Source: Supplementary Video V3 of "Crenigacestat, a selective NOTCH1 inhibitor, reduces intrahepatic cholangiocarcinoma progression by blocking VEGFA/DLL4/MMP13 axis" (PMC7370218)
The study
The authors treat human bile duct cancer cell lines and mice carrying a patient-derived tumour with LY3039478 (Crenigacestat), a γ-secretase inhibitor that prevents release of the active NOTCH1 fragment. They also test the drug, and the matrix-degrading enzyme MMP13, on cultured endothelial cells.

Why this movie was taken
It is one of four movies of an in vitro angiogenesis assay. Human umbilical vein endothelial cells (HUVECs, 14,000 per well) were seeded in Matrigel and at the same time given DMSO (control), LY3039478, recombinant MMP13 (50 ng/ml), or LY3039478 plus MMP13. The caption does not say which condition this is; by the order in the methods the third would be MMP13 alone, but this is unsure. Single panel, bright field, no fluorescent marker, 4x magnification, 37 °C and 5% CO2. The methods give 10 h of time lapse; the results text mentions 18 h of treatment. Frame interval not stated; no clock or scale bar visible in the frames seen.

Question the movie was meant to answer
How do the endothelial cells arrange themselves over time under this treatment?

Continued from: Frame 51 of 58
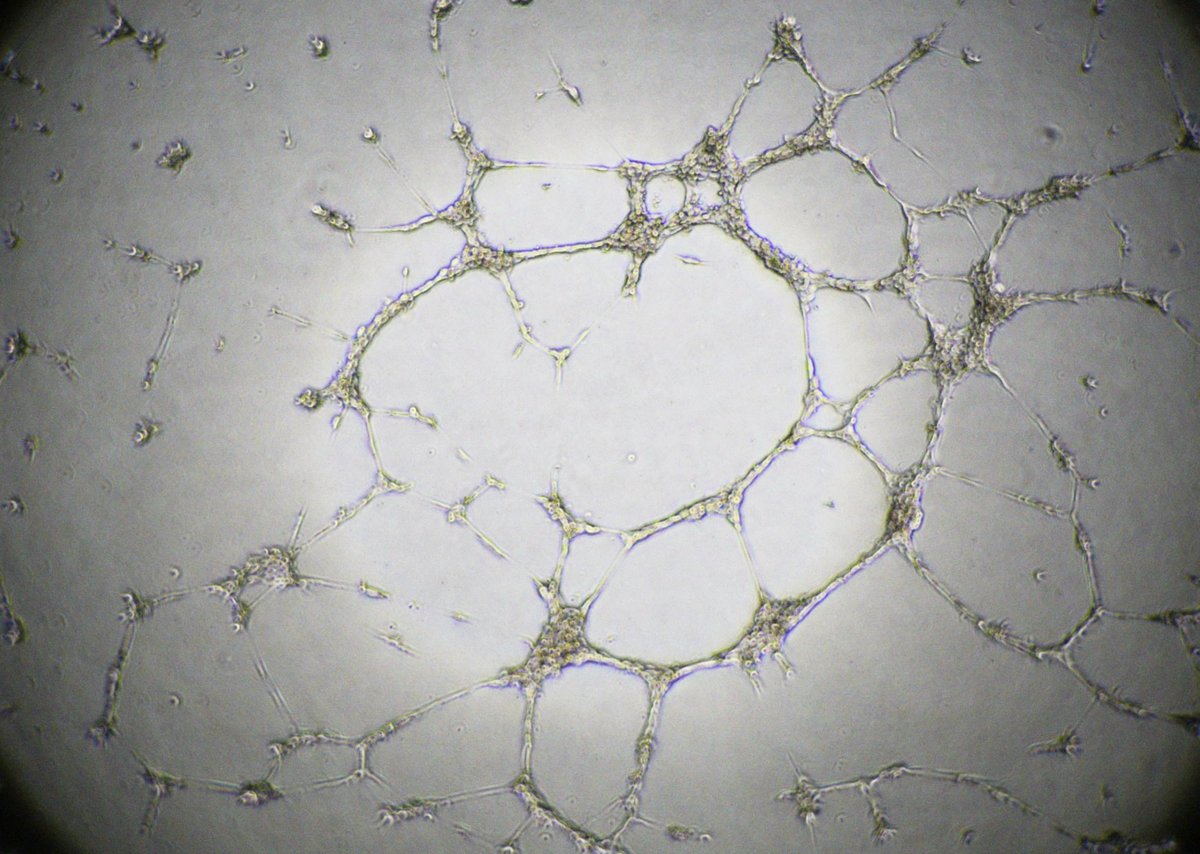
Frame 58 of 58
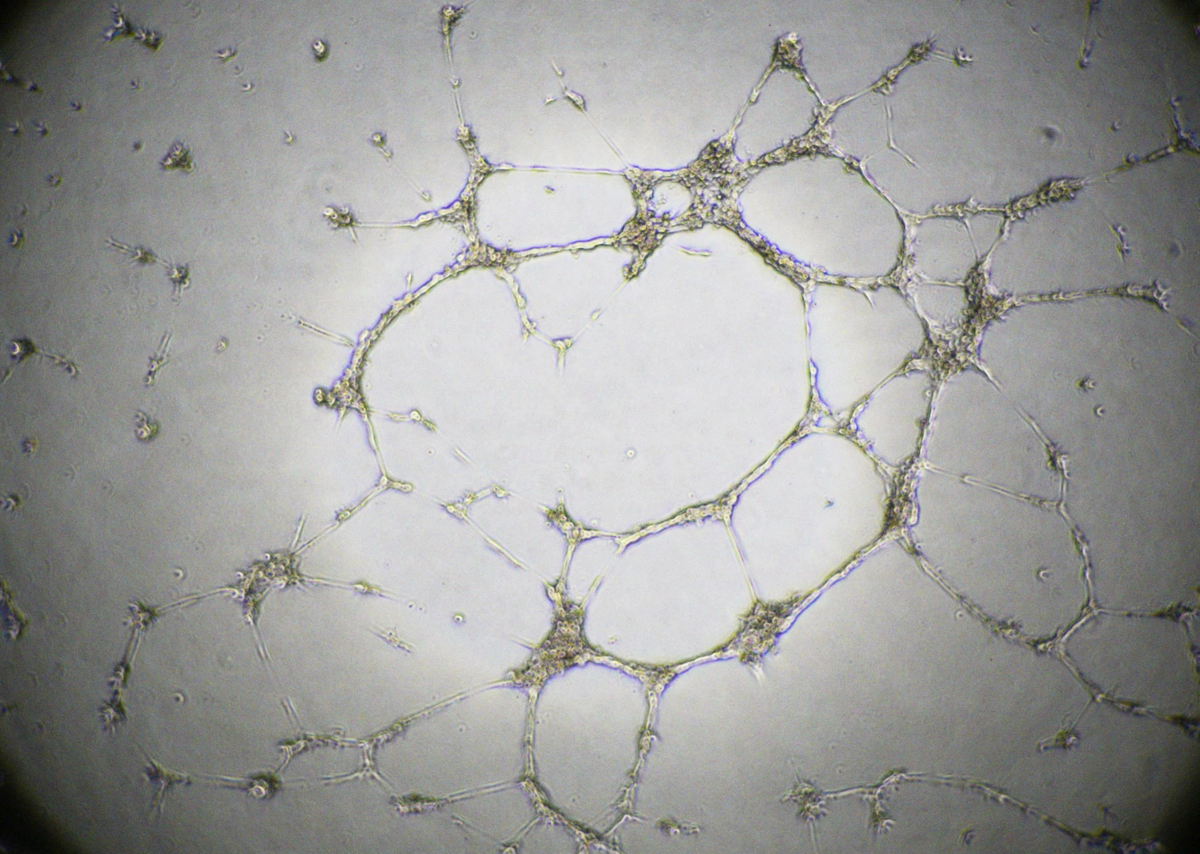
The endothelial network ends the movie still coarsening: thick cords persist while small meshes and thin links disappear. Cells right of the central space draw their tiny triangular mesh almost shut into a single node. In the upper belt, they fill one of two small openings and narrow the other. The stub facing the central space shortens into a knob, as expected of cells pulled back into a contractile node. The cord bounding the central space on the right remains a single bare strand along its upper stretch, yet does not break.

The recent repairs mostly last. The left cord stays joined to the lower-left clump by a cellular strand, both lower-right contacts hold, and the right strut above the lower cords persists; the left strut is thin again. The chain from the left cord to the lower cluster still hangs on fine threads at its two ends, little changed. Fresh losses fall on other slender links: the lower-left clump's strand to the cord below opens a gap, a strand leaving the dense right cluster parts, and a chain among the isolated outer left groups breaks. Cells still explore: the fine process from an isolated cell to the upper belt thickens.

The treatment therefore permits assembly, repair and a lasting multicellular frame, while many thin links remain short-lived. Ordinary contraction could explain this; an MMP13 or inhibitor effect needs the matched control.

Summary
Endothelial cells organize by gripping the Matrigel, elongating, joining neighbours and pulling, probably through actomyosin tension carried across VE-cadherin contacts; on fibrous gels, blocking myosin II or ROCK prevents such networks (PMC6327038). Times are estimates, as the movie shows no clock; 58 frames are taken to span 10 to 18 h.

At frame 1 most cells are rounded or in short chains. By frame 9 (about 1.4 to 2.5 h) existing cells have gathered into a connected network, first where they were crowded. By frame 15 (2.5 to 4.4 h) cells pack into thicker cords, while links still form in the sparse interior up to frame 22 (3.7 to 6.6 h), though some thin ones already fail.

From frame 28 (4.7 to 8.5 h) coarsening dominates: small meshes contract into nodes, neighbouring strands merge and thin links break. In the central part of the field, enclosed openings outlined by cells fall from about 34 at frame 9 to 18 at frame 22, 9 at frame 35 and 6 at frame 58 (an automated count that misses openings bounded by the finest threads). By frame 43 (7.4 to 13.3 h) sturdy cords frame fewer, larger meshes. Some links form or strengthen by frame 51, and most of these last to frame 58 while other thin links fail. The main frame survives around a large central opening, though its right side has thinned to one strand.

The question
The movie answers the question partly. It clearly shows how the cells arrange themselves: scattered cells (frame 1) form a many-meshed network (frames 9 to 22), which coarsens into thick cords and compact nodes (frames 28 to 58). This treatment therefore permits migration, adhesion, network formation and some late repair, and does not cause general collapse. Many thin links do not last, and the outermost left groups beside the upper belt never join; cells farther down that side do.

It does not show a treatment effect. The other three wells of the assay also lose most or many of their enclosed openings by the same count, and untreated microvascular endothelial cells on Matrigel do so as well (PMC12074657), so coarsening is not specific to this treatment. The condition is uncertain, seeding is uneven, there is one well per movie, and the movies start at different stages and may differ in frame interval. Any claim that MMP13 or γ-secretase inhibition changed speed, mesh number or stability needs matched, replicated wells. Lumens, Notch activity and proteolysis cannot be judged here.

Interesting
1. Link survival tends to depend on thickness. Many thin interior spans break (frames 28 to 58) while multicellular cords hold, perhaps because more cells share the load. There are exceptions: the right side of the central space thins to one strand by frame 43 and still holds at frame 58, and some threads fill with cells and become strands. So thickness is not the whole rule; tension and cell supply may matter too. Traction force microscopy, laser cutting and graded ROCK inhibition would test it, with VE-cadherin imaging to show whether junctions or gel grip fail first.

2. Small meshes close while large neighbours stay open: the upper-right ring shrinks to a small hole by frame 35 and is gone by frame 43, and one upper-belt opening fills by frame 58. Other work also finds smaller meshes closing while large ones merge (PMC12074657). Closure may depend on size, or on wall thickness and local cell number. I am fairly sure of the pattern, less of the rule. Tracking every mesh across replicate wells, or patterning meshes of set size, would separate these.

3. The outermost left groups elongate but stay isolated, and several later round up or break. Joining may need a threshold density, as in microvascular endothelial cells, which fail to span the well when seeded too sparsely (PMC12074657), with tension from partners sustaining elongation. I am moderately confident; local gel differences could contribute. Seeding gradients on flat gels of known stiffness would test it.

